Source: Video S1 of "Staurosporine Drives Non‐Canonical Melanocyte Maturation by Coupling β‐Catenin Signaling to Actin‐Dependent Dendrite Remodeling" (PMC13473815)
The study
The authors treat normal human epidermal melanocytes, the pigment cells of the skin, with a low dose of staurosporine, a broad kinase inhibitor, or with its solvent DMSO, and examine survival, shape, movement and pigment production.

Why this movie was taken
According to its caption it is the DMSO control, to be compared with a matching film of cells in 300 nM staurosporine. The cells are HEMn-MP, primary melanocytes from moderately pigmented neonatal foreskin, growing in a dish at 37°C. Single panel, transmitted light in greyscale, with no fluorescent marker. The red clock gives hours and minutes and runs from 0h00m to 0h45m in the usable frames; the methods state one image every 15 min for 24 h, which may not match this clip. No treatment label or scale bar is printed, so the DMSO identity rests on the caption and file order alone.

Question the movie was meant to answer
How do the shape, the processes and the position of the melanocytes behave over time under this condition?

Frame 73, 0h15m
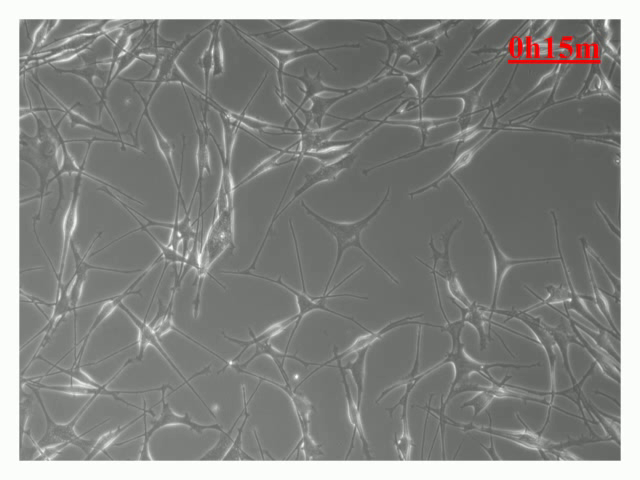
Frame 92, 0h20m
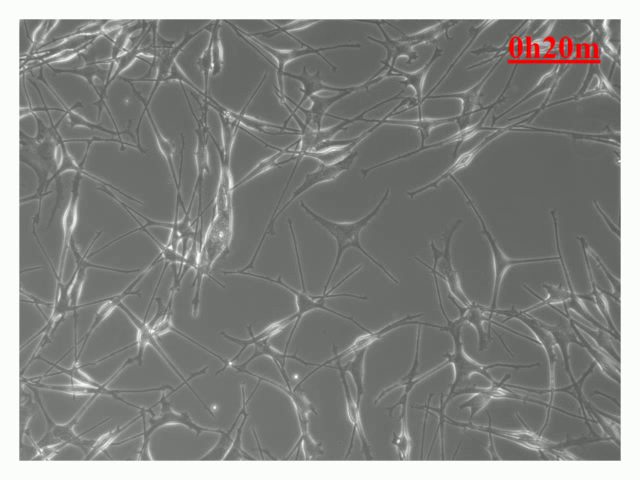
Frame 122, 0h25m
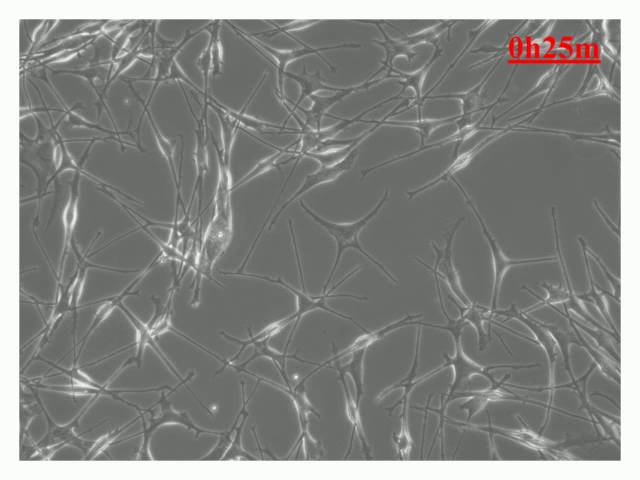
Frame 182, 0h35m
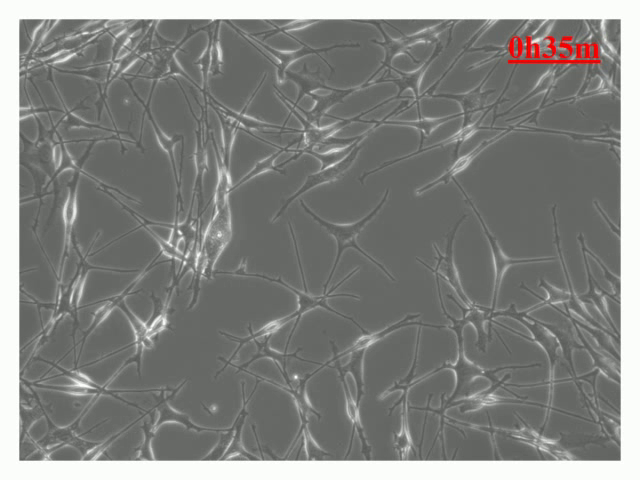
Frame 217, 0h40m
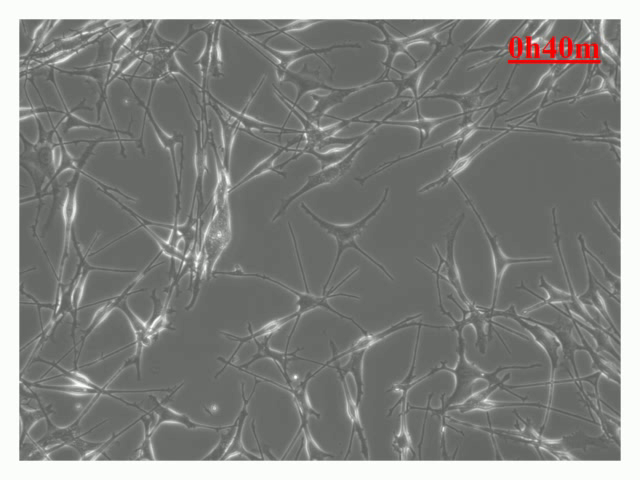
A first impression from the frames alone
Three long dendrites around one open area disappear in the same sampling step while most others persist. Seen: two long straight arms of or beside the crossing cells, and a long process from the upper network, are present at 0h25m and gone at 0h35m. No comparable loss is seen in the other gaps. One arm had thinned to a thread by 0h25m; a dark sliver lies near its former end, and a spur stands where the upper process ended. Known: cells can retract by detaching, or can break a process behind a fixed tip. Inference: losing three neighbours together could be coincidence in a long sampling gap. It could also be a mechanically coupled collapse, in which one release changes the load on crossing or touching arms. Long dendrites would then fail in local groups even without the inhibitor.

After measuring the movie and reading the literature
Three pigment-cell arms vanish in one gap
In one film of control human pigment cells, three long arms around one empty patch were lost between two pictures ten minutes apart; two of them seem to come from the same cell or tight pair, and nothing shows that one loss caused another.

What cannot be settled comes first. The order of the losses, who owns each arm, and whether one loss triggers another need second-scale imaging, a membrane label and a cut. None is available, and the clustering test in the longer films failed for lack of sensitivity.

Melanocytes in this control film form a loose net of long straight arms. Three arms around one empty patch are present at 0h25m and gone at 0h35m. Line responses fall from 3.73 to 0.26, 7.10 to 1.27 and 4.22 to 1.05, while a neighbouring arm holds at 4.2-4.4. A field-wide search returns these three events in 5 of 5 settings and no comparable group in the other 7 gaps. Erased arms were recovered in 3 of 3 open-ground trials but 25 of 40 overall, so losses inside dense net can be missed. Drift and focus do not explain it.

Two facts weaken a grouped collapse. The gap is double: the 0h30m image is missing, and the rest of the field has changed by as much as in other 10-min lags. And the two lower arms converge on one bright body or tight pair, so there may be two events, not three. Two would share a gap by chance in about 14% of cases; three in about 2%. Both figures are post hoc. The upper arm lies 123-156 px from the others and does not visibly touch them.

All 3 arms leave something behind: an extension beyond a contact dot, a separate sliver, and a shrinking spur. The lower two look like breaks behind fixed tips. The upper may be a branch of the central cell withdrawing to its foot, so its assignment to the upper network is uncertain.

Signs of tension are weak. The body moved about 2 px away from the lost arms, but an uninvolved arm moved about 6 px. The body brightened 11% across the gap, but 30% earlier without any loss. Debris beside arm B stayed put, which argues mildly against flow.

The paper plots dendrite number, length and branching, not loss. Abrupt retraction on adhesion release is known in other cells, and force balance in contacting axons. I commit to ordinary retraction in a double-length gap, about 65%, against coupled collapse at about 15%.

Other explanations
1. Mechanically coupled collapse (first reader), about 15%. For: three neighbours, one gap (0.021 if independent); straight arms; the body at A and B moved 2 px left and 1 up, away from the lost arms (0-1 px in other gaps), and the lower cell 1-2 px. Against: an uninvolved free arm moved about 6 px in the same gap and 5 px in a later 5-min gap, so such shifts do not discriminate; the upper arm is 123-156 px away with no visible contact to A or B; other arms between them stay.
2. Shared local trigger (flow, diffusible contraction signal), about 10%. For: simultaneous at 10-min resolution. Against: loose-looking debris beside arm B stayed within 0-1 px, though it may be stuck down; free arms nearby persisted.
3. The upper process is a branch of the central cell withdrawing to its foot, about 45% for that arm and compatible with the above. For: flared foot sliding with the host arm (column 258 to 251 by 0h20m measured; about 240 at 0h25m by eye, where the automatic trace lost it), faint upper half, shrinking spur. Against: a broken-off tip could leave the same spur.
4. Artefact of focus, drift or splice, under 5%: a frame is missing, but the arms stay absent in all 3 later images and the control arm is unchanged.

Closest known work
Nearest opened: PMC10881163 (passages): abrupt, apparently passive tail retraction of mesenchymal cells on adhesion release. Same: sudden loss of a long process. Differs: other cells, no grouping.
PMC5478281 (passages): tension and adhesion set the layout of contacting axon networks, and networks later collapse. Same: contact network under tension. Differs: axons, zippering rather than arm loss.
PMC7461560 (passages): melanocyte dendrites shed melanosome clusters. Same: dendrite material left behind. Differs: globules, not broken arms.
Not opened, search abstracts only: PMC5584231 (peroxide-treated melanocytes retract dendrites); PMC7617726 and PMC11900186 (retraction fibres and membrane tension).
Left as new: only the anecdote of three neighbouring melanocyte arms lost in one 10-min gap. My searches found no paper testing whether neighbouring dendrites fail together.

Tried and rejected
Sato ridge detector: failed on the visible losses, discarded. Space-time clustering in S3: 4-11 events depending on settings, one same-step pair within 60 px giving p 0.036 at one setting and 0.11 or no pair at others, no validated positives; not evidence either way. S4: 0 events, equally uninformative. A check returned nothing; a check ended in a plotting error after its numbers, so S3 detections were never checked by eye. Recoil by patch matching: not discriminating. Body brightening as a sign of retraction: rejected, because a larger rise came without loss.

